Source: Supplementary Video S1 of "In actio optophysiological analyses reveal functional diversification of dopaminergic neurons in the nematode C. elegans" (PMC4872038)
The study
The authors built a microscope that auto-tracks a freely moving adult C. elegans hermaphrodite, to record or optogenetically stimulate individual dopaminergic neuron pairs, and used it to study the response to entering a lawn of food bacteria.

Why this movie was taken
It illustrates the tracking and calcium imaging set-up. Left: GCaMP fluorescence in false colour (no colour scale given). The calcium imaging worms carry GCaMP6f (brighter when calcium rises) and mCherry under the dat-1 promoter, in dopaminergic neurons; mCherry is not shown here. Right: bright field image in infrared light. The white box is not explained; it is probably the pattern-matching region that guides the motorized stage, usually set around the head ganglia. The neurons are not labelled; three pairs (CEPD, CEPV, ADE) lie in the head, and left and right cells of a pair may overlap. Strain, feeding state and whether food is present are not stated for this movie. It plays at real speed (1×); no clock or scale bar. The methods give fluorescence sampling every 100 ms and tracking at 200 Hz.

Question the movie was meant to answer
How well are the head region and the fluorescent neurons kept in view as the worm moves, and does their signal change?

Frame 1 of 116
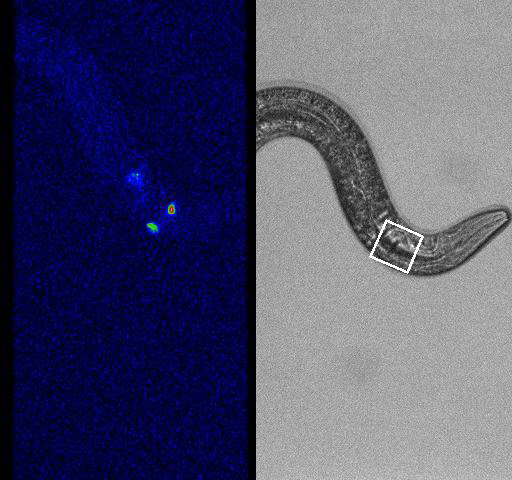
The dopaminergic neurons in this adult's head form a small mechanosensory system. From other work, the CEPD and CEPV cells send ciliated dendrites to the nose tip and ADE ends in the body wall farther back. Contact with the texture of bacteria activates them, and the dopamine they release slows locomotion. GCaMP6f brightens when calcium enters these cells, so the set-up can test whether their activity follows what the freely crawling worm meets.

The worm is now bent in two opposite curves, the posture of an undulating crawler, in which dorsal and ventral body-wall muscles contract alternately; worms crawl on their side, so these bends lie in the image plane. One frame cannot show its direction or speed. Its nose is extended, no lawn edge is evident, and the tracking box sits over the rear of the pharyngeal region.

Two compact GCaMP sources lie side by side across the head, one stronger than the other, probably CEP cell bodies. A weaker, blurred source lies behind them, possibly ADE out of focus, where a faint trunk glow, probably gut autofluorescence, begins. Without mCherry or a baseline, their brightness differences may reflect expression, focus or overlap of left and right cells as much as calcium.

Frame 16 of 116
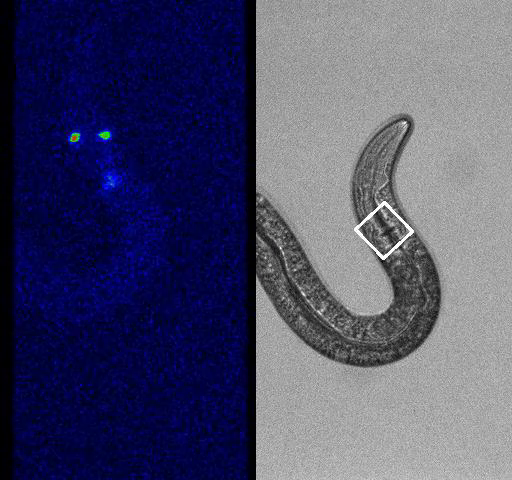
The worm is crawling forward, which settles the direction the first frame left open. Its head bends deeply to one side, straightens, then curves the opposite way, while the earlier bend passes from the rear of the pharynx into the trunk. Waves travelling tailward push a worm forward. From other work, head motor circuits set up each bend and B-type motor neurons pass it along, because each segment senses the curvature of the one in front. The muscles behind this sequence are not visible here.

The tracking box turns with the same tissue throughout, probably the terminal bulb of the pharynx. Both bright GCaMP sources, and the dim one behind them, turn with the head in the same order, as cells fixed in it should. The same source of the pair stays the brighter one through opposite bends, and the small fluctuations show no clear calcium transient. Head swings of this size therefore do not visibly drive these cells, although without mCherry a small response could be missed.

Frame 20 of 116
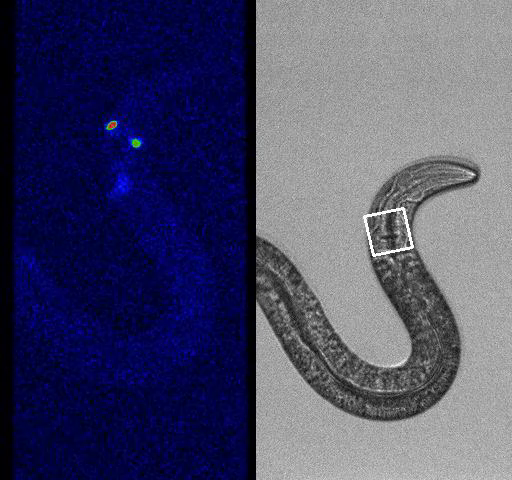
The worm is driving its head further into one swing while it keeps crawling forward. The bend ahead of the pharyngeal terminal bulb tightens steadily until the nose points almost at right angles to the neck, so muscles along the inner side of the curve are probably shortening as the opposite side relaxes. From other work, head motor neurons such as SMD and RMD set this alternation. The older, opposite bend now lies farther behind the bulb, with a straighter stretch between them, as expected when the trunk follows the path the head laid down.

The paired GCaMP sources turn with the head and keep their spacing, so the worm has not rolled noticeably. The source on the outer side of the bend remains the brighter, and its slight strengthening is within flicker. Dopaminergic cells therefore show no clear calcium response even to this deep bend. CEP cilia in the nose, which carry the mechanosensitive channel TRP-4, probably need contact with texture.

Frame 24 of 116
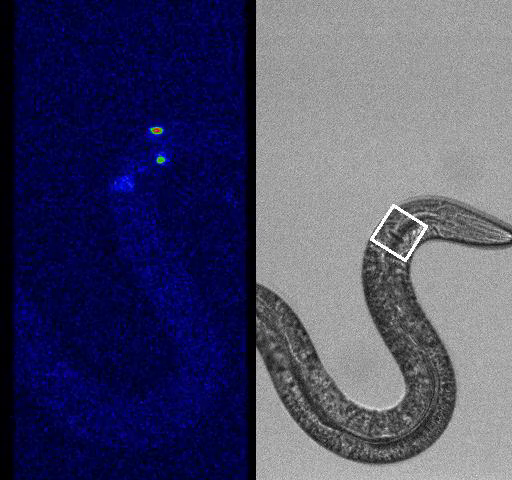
The head swing has passed its peak, and the bend is now travelling backward through the neck. The curve ahead of the pharyngeal terminal bulb opens, leaving the head straighter, while the bulb turns by about 45 degrees and the tightest bending comes to lie around and just behind it. The nose keeps nearly the same heading, so the neck is following the path the head set. Muscles on the inner side of the head are probably relaxing as those farther back take over, which fits the curvature-sensing relay described earlier.

The two GCaMP sources turn through about the same angle as the bulb and keep their spacing, and the dim one keeps its place behind them. All three are thus carried passively with the surrounding tissue. The outer source stays brighter and neither shows a sustained rise, so moving the bend into the neck evokes no visible calcium response. The nose reaches the edge of the bright field view, yet tracking holds the bulb and cell bodies in view.

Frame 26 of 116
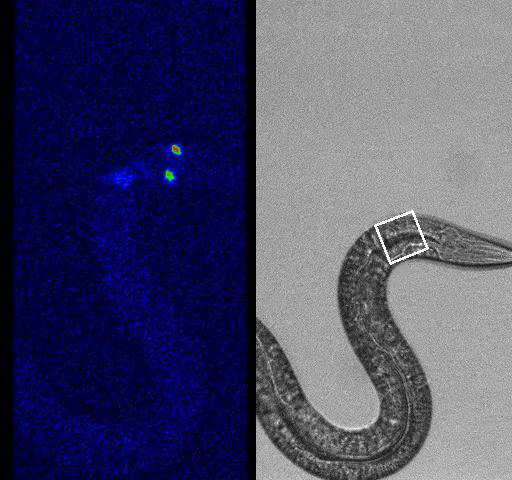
The bend has left the head and is now entering the anterior trunk, so the relay of contraction is passing behind the pharynx. The pharyngeal terminal bulb turns by about 35 degrees more and comes nearly into line with the almost straight head, while the tightest curve now lies just behind it. The nose's heading changes much less. The older, opposite bend also shifts tailward relative to the bulb by a similar distance, so the wave moves back as a whole. Body-wall muscles along the inner side of the anterior trunk are probably shortening now, under B-type motor neurons.

The paired GCaMP sources turn only about 20 degrees, less than the bulb. This fits CEP cell bodies lying ahead of it, in tissue that has already straightened. The outer source remains brighter and neither changes beyond flicker, so there is still no visible calcium response as the neck straightens. The bulb stays almost fixed in view, so tracking is compensating for the forward crawl.

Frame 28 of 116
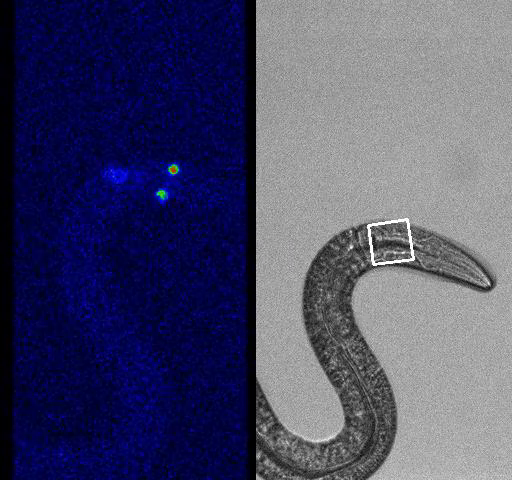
The worm keeps crawling forward, but its head has turned again toward the inner side of the bend just made instead of swinging across. The nearly straight head of the last note now curves gently ahead of the pharyngeal terminal bulb, mostly late in the interval, while the bulb itself turns about 10 degrees and both trunk bends shift farther tailward. Muscles at the front of the head are therefore probably shortening on that side again while the older wave continues behind. From other work, the head muscles have finer innervation than the trunk, and RMD and SMD neurons can add small deflections like this one. It might be a brief exploratory movement or a bias in steering, which one swing cannot separate.

The paired GCaMP sources turn about 10 degrees with the head, in the same order and with no change in brightness beyond flicker. This renewed bending therefore evokes no visible calcium response either. The nose is back in full view, and the bulb stays nearly in place while the trunk sweeps past it.

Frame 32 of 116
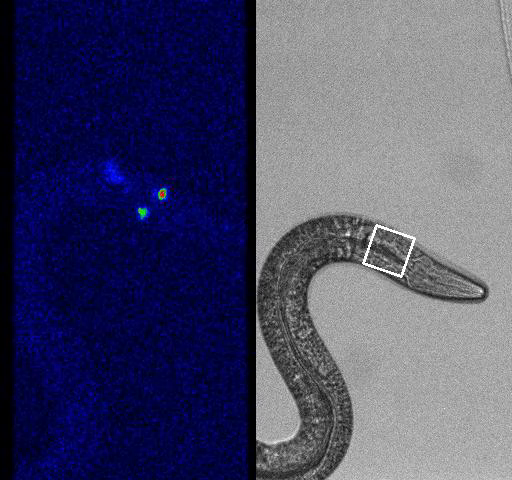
The worm has begun the opposite head swing, so the renewed turn inward in the last note was brief and did not become a sustained turn. The head holds its inward curve at first, then quickly bends the other way ahead of the pharyngeal terminal bulb, bringing the nose round by roughly 30 degrees. Muscles along the formerly outer side of the head are probably shortening now, as the head motor circuit switches sides. Meanwhile the bulb turns about 25 degrees the other way, following the older bend as it passes into the anterior trunk. Front and rear are thus in opposite phases of the same forward wave.

The paired GCaMP sources turn about as much as the bulb and keep their spacing, and their brightness shows no sustained rise, so the reversal evokes no visible calcium response. A faint curved line has appeared ahead, possibly a lawn edge or an old track; the nose has not reached it, so it offers no test of contact yet.

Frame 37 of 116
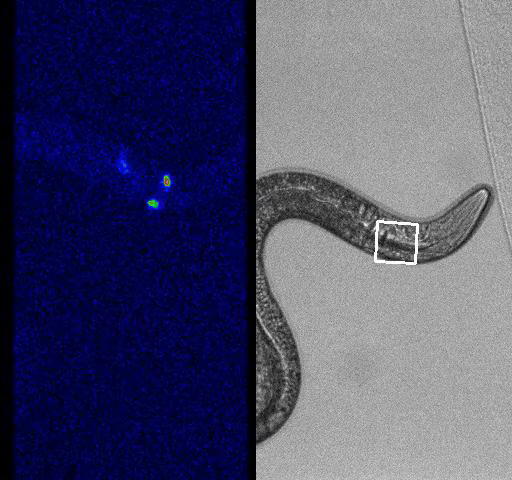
The worm completes the new head swing while crawling forward, bringing its nose almost to the boundary ahead. The head bends steeply ahead of the pharyngeal terminal bulb first, turning the nose by roughly 60 degrees. The nose then nearly holds its heading while the bulb, which had been turning the other way, swings back about 15 degrees to follow. The bend is therefore already passing into the neck, as in the previous swing but on the opposite side, while the older curve moves farther back along the trunk.

The paired GCaMP sources turn about as much as the bulb and keep their spacing. The brighter one now lies on the inner side of the bend, and neither brightens, so deep bends to either side leave these cells without a visible calcium response.

Grainy texture beyond the line but not before it makes a bacterial lawn edge more likely than an old track. The nose has not clearly crossed it, so the CEP cilia have probably not yet met that texture, and this remains a pre-contact reference.

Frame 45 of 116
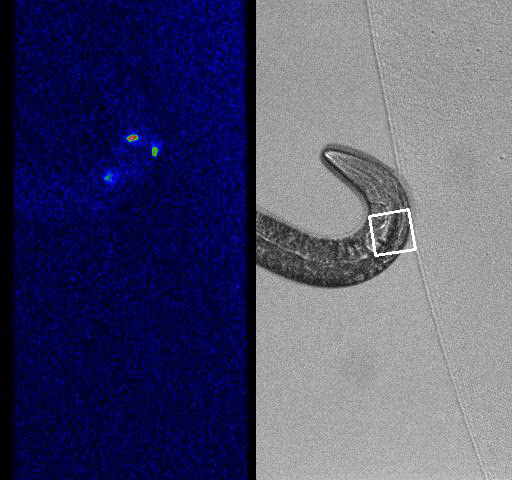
The worm swings its head away from the probable lawn edge in the deepest bend so far, yet it keeps crawling forward without slowing. The nose tip at most grazes the edge around frames 38 and 39, then turns about 100 degrees in all, mostly early on, and the pharyngeal terminal bulb follows by a similar angle. The tightest curve thus moves from head to neck, then reaches tissue just behind the bulb, as a forward wave should. Muscles on the inner side are probably contracting strongly. A steering bias or a response to the graze could deepen the bend, but it continues a swing that was under way before the edge was reached. Ground beyond the line now glows in the GCaMP channel, as bacteria can, which strengthens the lawn reading.

The nose does not visibly enter the lawn, whereas the outer side of the head and neck comes to overlap its edge by up to about a quarter of a body width. The paired GCaMP sources turn about 90 degrees, keep their spacing and show no sustained rise, so the graze evokes no visible CEP response. The dim source, possibly ADE, sharpens slightly at the end but stays close to the range it showed on bare agar, so no touch response is evident.

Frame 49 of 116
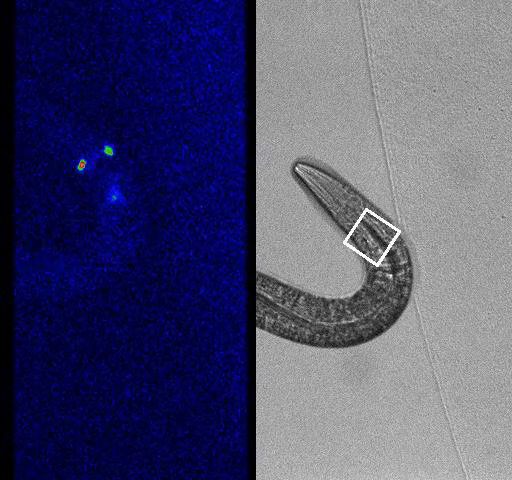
The worm passes its deep bend from the neck into the anterior trunk and keeps crawling forward. The pharyngeal terminal bulb turns about 45 degrees toward the head's earlier heading, mostly early on, and the tightest curve comes to lie behind it. Meanwhile the head straightens, bends slightly back toward the probable lawn edge, then straightens again. This was probably a brief activation of the opposite head muscles, not yet a full opposite swing; whether the edge influenced it cannot be judged. The nose stays clear of the lawn, leaving sustained CEP contact untested.

The paired GCaMP sources turn about 60 degrees in the same order, without a sustained rise. The dim source, possibly ADE, becomes slightly more diffuse although the outer side of the neck and anterior trunk still overlaps the edge, so there is no sign that this contact activates ADE. That fits the anatomy: ADE endings are lateral, whereas a worm on its side meets this edge with its dorsal or ventral surface.

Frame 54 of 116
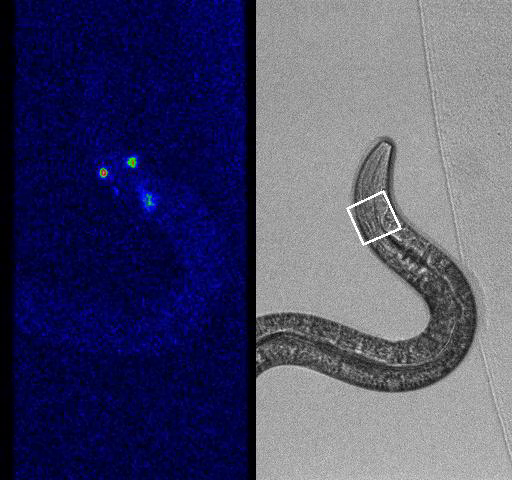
The worm now makes the full opposite head swing that was only hinted at before, bringing its nose back toward the probable lawn edge as it crawls forward. After a brief hold the nose turns quickly and goes on to about 70 degrees. Muscles on the edge-facing side of the head are probably shortening, while the older bend moves into the anterior trunk, whose outer side now lies by the edge. The nose remains clear, so CEP contact is still untested.

The paired GCaMP sources keep their spacing and order, without a sustained rise. The dim source, possibly ADE, gradually brightens and sharpens while the neck moves away from the edge, and a faint extra spot appears beside it. This argues further against edge touch and favours cells coming into focus as the neck bends, though a small calcium rise cannot be excluded.

The tracking box slips forward toward the pair at the end, so its final turn overstates rotation of the bulb.

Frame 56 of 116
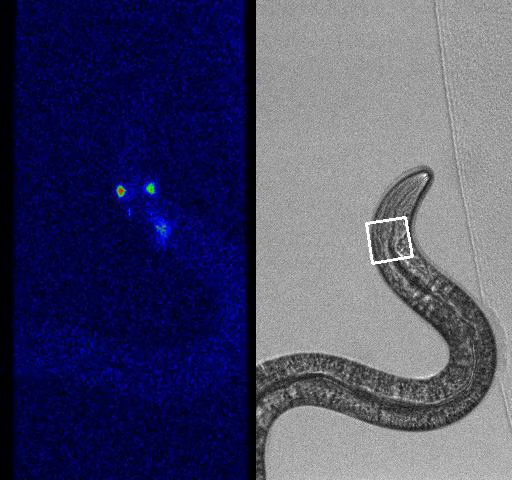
The worm is carrying its head farther toward the probable lawn edge, and the bend is already passing into the neck as it crawls forward. The nose turns another 20 to 25 degrees and closes about half the gap to the edge, while tissue around the pharyngeal terminal bulb turns nearly as much. The older, opposite bend slips tailward by less than half a body width. Edge-facing muscles of the head and neck are probably still shortening. The nose remains clear, so this is still before CEP contact.

The paired GCaMP sources turn about 15 degrees, keep their spacing and show no rise beyond flicker. The dim source, possibly ADE, fades and spreads again although the head keeps bending, so its brightness does not simply follow bend depth. Focus or motion blur as the worm shifts in view could explain this; without mCherry, a small calcium decline cannot be excluded. The box now keeps its place relative to the pair, so the slip has not continued.

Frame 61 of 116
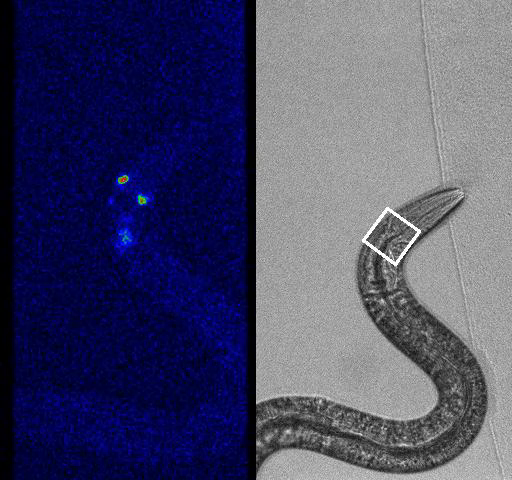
The worm brings its nose across the probable lawn edge, making its first clear entry and ending the pre-contact period. The nose reaches the line about midway through the interval, then advances to about a third of a body width beyond it, without withdrawing, while the trunk keeps its earlier speed. Meanwhile the rear pharyngeal region turns about 45 degrees and the nose less, so the head straightens as the bend moves into the neck. Edge-facing muscles there are probably shortening while those at the front of the head relax, which extends the same forward swing into the lawn.

The CEP cilia in the nose tip can now probably touch bacterial texture. The paired GCaMP sources turn about 50 degrees and keep their spacing, but neither shows a rise clearly beyond flicker; the weaker one looks slightly stronger at the end, too little to call a response. Contact has been brief, so a calcium response and any dopamine-dependent slowing may still follow. ADE endings remain outside the lawn, and the possible ADE source stays dim and diffuse.

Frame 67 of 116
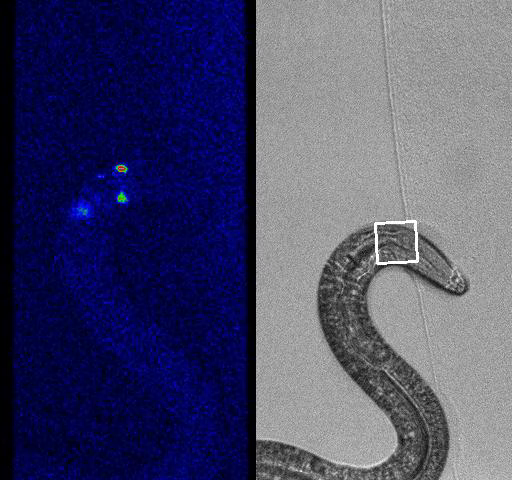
The worm stays in the lawn after entering it, but bends its head again toward the inner side of the same curve instead of swinging across. The nose turns first and quickly, until its tip points almost along the edge. The rear pharyngeal region then turns about 50 degrees, mostly late, as the head straightens and advances to about one body width inside. Muscles on the inner side of the head probably contracted again before the bend moved into the neck. This resembles the earlier brief inward turn, but is deeper and now feeds into the forward wave; whether bacterial contact promoted it is uncertain.

The CEP cilia have probably had continuous access to lawn texture, yet the paired GCaMP sources turn about 40 degrees, keep their spacing and show no sustained rise. The weaker one's slight strengthening at entry has not persisted, so it was probably flicker. The nose gains little depth while it turns along the edge, but the trunk keeps crawling at about a fifth of a body width per frame, as before entry, so the worm is not slowing. The possible ADE source stays mostly dim, its tissue still outside.

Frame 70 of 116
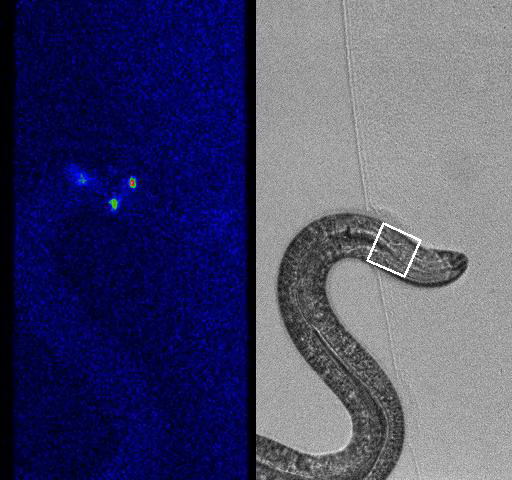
The worm now makes the opposite head swing that it postponed at entry, and it keeps crawling into the lawn. The nose tip turns roughly 60 degrees toward the outer side of the older curve, mostly early, while the rear pharyngeal region turns about 25 degrees the other way as that curve moves into the anterior trunk. Muscles on the newly concave side of the head are probably shortening as the head motor circuit switches sides. The same front-to-rear opposition appeared before contact, so the forward rhythm survives entry.

The nose advances steadily from about one to two body widths inside, giving no sign yet of the slowing that dopamine is known to promote on food. The CEP cilia have probably stayed in contact with lawn texture, yet the paired GCaMP sources turn about 40 degrees, keep their spacing and change no more than flicker. A small or already adapted response cannot be excluded. The possible ADE source stays dim and diffuse, its tissue probably just short of the edge.

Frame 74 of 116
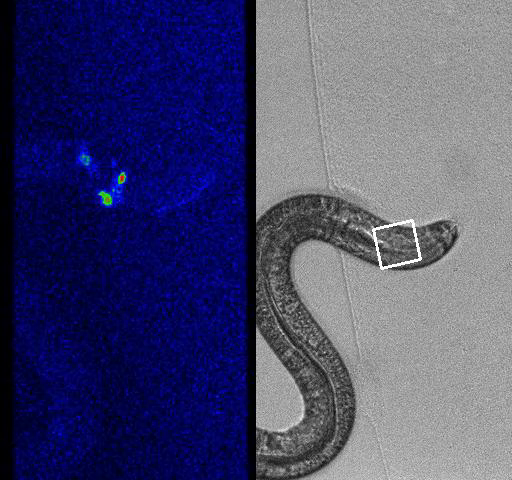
The worm deepens the new head swing while crawling farther into the lawn, and its GCaMP signal now strengthens, the first candidate for a calcium response to food. The weaker CEP source roughly doubles in area and develops a second lobe, almost all in the last two frames, and the stronger one grows slightly. Faint streaks running from the pair toward the nose become clearer, possibly CEP dendrites. If CEP cilia sense the texture, calcium would be expected to rise in dendrite and cell body. A focus shift, or a slight roll separating left and right cells, could also explain this, especially as the possible ADE source sharpens too. The rise must persist to count as a response.

The nose turns roughly 30 to 40 degrees into the new bend and advances by about 0.6 of a body width without stopping. The trunk moves about a quarter slower than around entry, a modest easing that starts before the GCaMP rise is clear, so it cannot yet be put down to these cells. The pair turns only slightly, suggesting that bending is concentrated ahead of it; the box turns more, but slips forward somewhat. The ADE endings are probably reaching the edge.

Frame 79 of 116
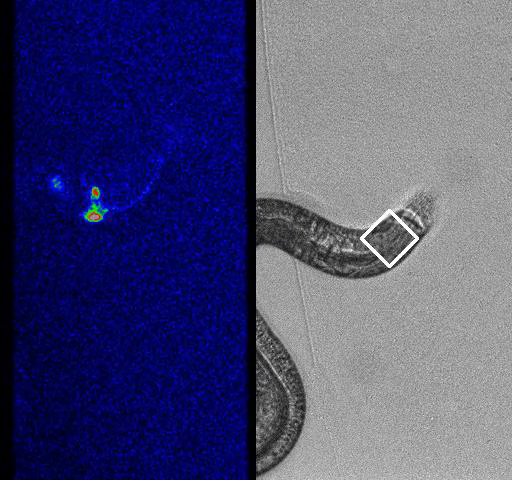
The worm's CEP cells now appear to be responding to the food: the GCaMP rise persists and grows while the worm keeps crawling. The formerly weaker source, on the outer side of the bend, spreads to about four times its earlier area, overtakes its neighbour by about frame 76 and stays bright. A thin process curving from it toward the nose, probably a CEP dendrite, becomes distinct, as expected if calcium rises along the cell, although better focus would reveal it too. The neighbour strengthens far less and the possible ADE source changes little, which weakens a general focus shift. Earlier deep bends gave no such rise, but a local focus change or slight roll remains possible, because the nose pales and blurs and the head looks shorter, as if it were tilting out of the image plane.

The head deepens its swing, and the pair turns about 30 degrees. The trunk still slides forward at about 0.14 body width per frame, roughly two-thirds of its pre-entry speed, so this is moderate slowing and not a stop. Because the easing began no later than the GCaMP rise, their order does not show that CEP activity caused it. Dopamine might contribute, but in other work its effect on locomotion takes time to build up after food entry (PMC13401234), and the altered head posture could also cost speed.

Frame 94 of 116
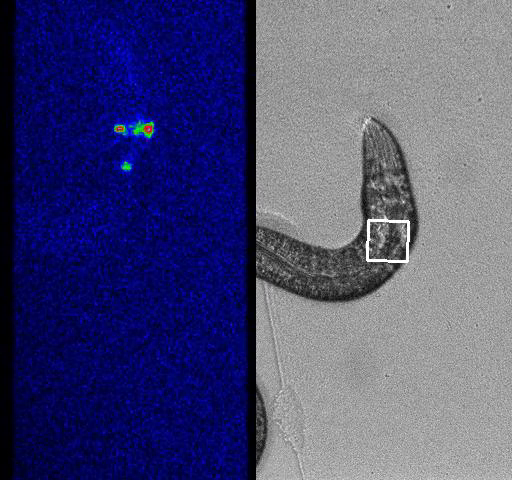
The worm crawls on at much the same reduced speed until about frame 89 and then drops to about a third of its pre-entry speed, its first strong slowing. The head bends further toward the inner side, looking short and blunt, then extends and straightens as the bend settles into the neck. The trunk advances about two body widths in all, with little gained after frame 90. This slower, still forward wave fits dopamine damping locomotor drive on food, although the deep turn could also cost speed, and in other work dopamine-deficient worms still slow on first entering food (PMC13401234).

The outer CEP source stays broad and bright with no lasting further rise, so calcium has probably reached a plateau. It falls briefly below its neighbour at frame 88 and rebounds fully in the next frame. So quick a recovery, just as the head extends, points to focus or tilt more than calcium, and shows how much posture can alter this signal. The pair turns about 90 degrees in the same order. The distinct process fades into diffuse glow while its cell body stays bright, so its earlier clarity probably depended partly on focus.

The possible ADE source brightens and sharpens at the very end, with its tissue now well inside the lawn. This could be delayed contact activation, but similar sharpening occurred before entry, so it must persist to count.

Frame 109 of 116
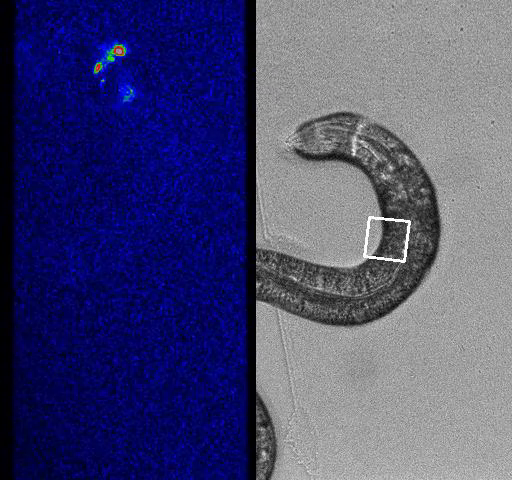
The worm stays slow inside the lawn and curls toward the side it was already bending to, so the head and anterior trunk form one deep C. The nose turns inward, opens partly as the bend passes into the neck, then turns inward again, about 100 degrees in all, and ends facing the edge from inside. Inner-side head muscles probably contracted twice without a full opposite swing. Dopamine is known to affect turning, but whether it does so here is unclear.

The trunk advances roughly one and a half body widths, at about half its pre-entry speed, so the slowing persists. The paired GCaMP sources turn about 40 degrees. The outer CEP source stays bright but varies in size and ends more compact as the patch between them shrinks, probably a plateau plus changes in focus. Its neighbour strengthens for a time, around frames 95 to 105, before falling back, which could be a smaller CEP response or light from the patch between them. The possible ADE source dims early, brightens again around frames 105 to 107 and fades by the end, so it is intermittent and fails the persistence test.

The tracking box slips off the pharynx onto the inner side of the trunk and the lawn surface beside it, and the cells drift off-centre though still in view.

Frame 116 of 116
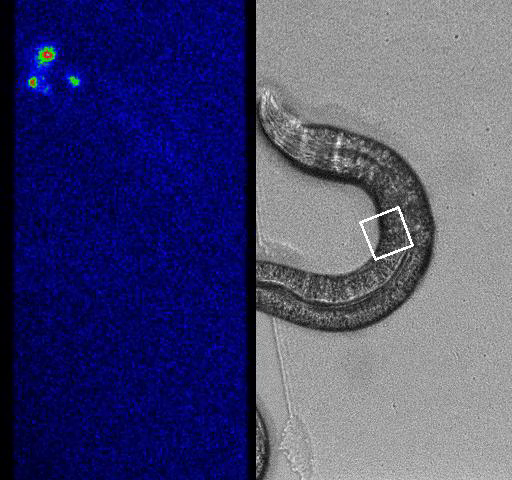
The worm finally makes the full opposite head swing, so the curl in the last note was a delayed alternation and not the start of a sustained turn. The nose turns about 70 degrees away from the edge, mostly early, while the paired GCaMP sources turn about 25 degrees the other way, following the older bend into the neck. The head motor circuit has probably switched sides. The trunk advances a little under one body width, so crawling remains slow, though it quickens slightly toward the end.

The outer CEP source dims by about a third as the head bend reverses, around frames 113 and 114, then recovers fully by the last frame. Even at its dimmest it stays above its level before entry, which fits a sustained, food-related calcium elevation with a change in focus or tilt on top. The possible ADE source brightens and sharpens early and stays so to the end, reaching its highest level so far. Delayed ADE activation is plausible, but this source brightens while both CEP sources dim and their spacing shifts, so without mCherry roll or focus explains it equally well. Tracking remains on the trunk, leaving the cells near the edge of view.

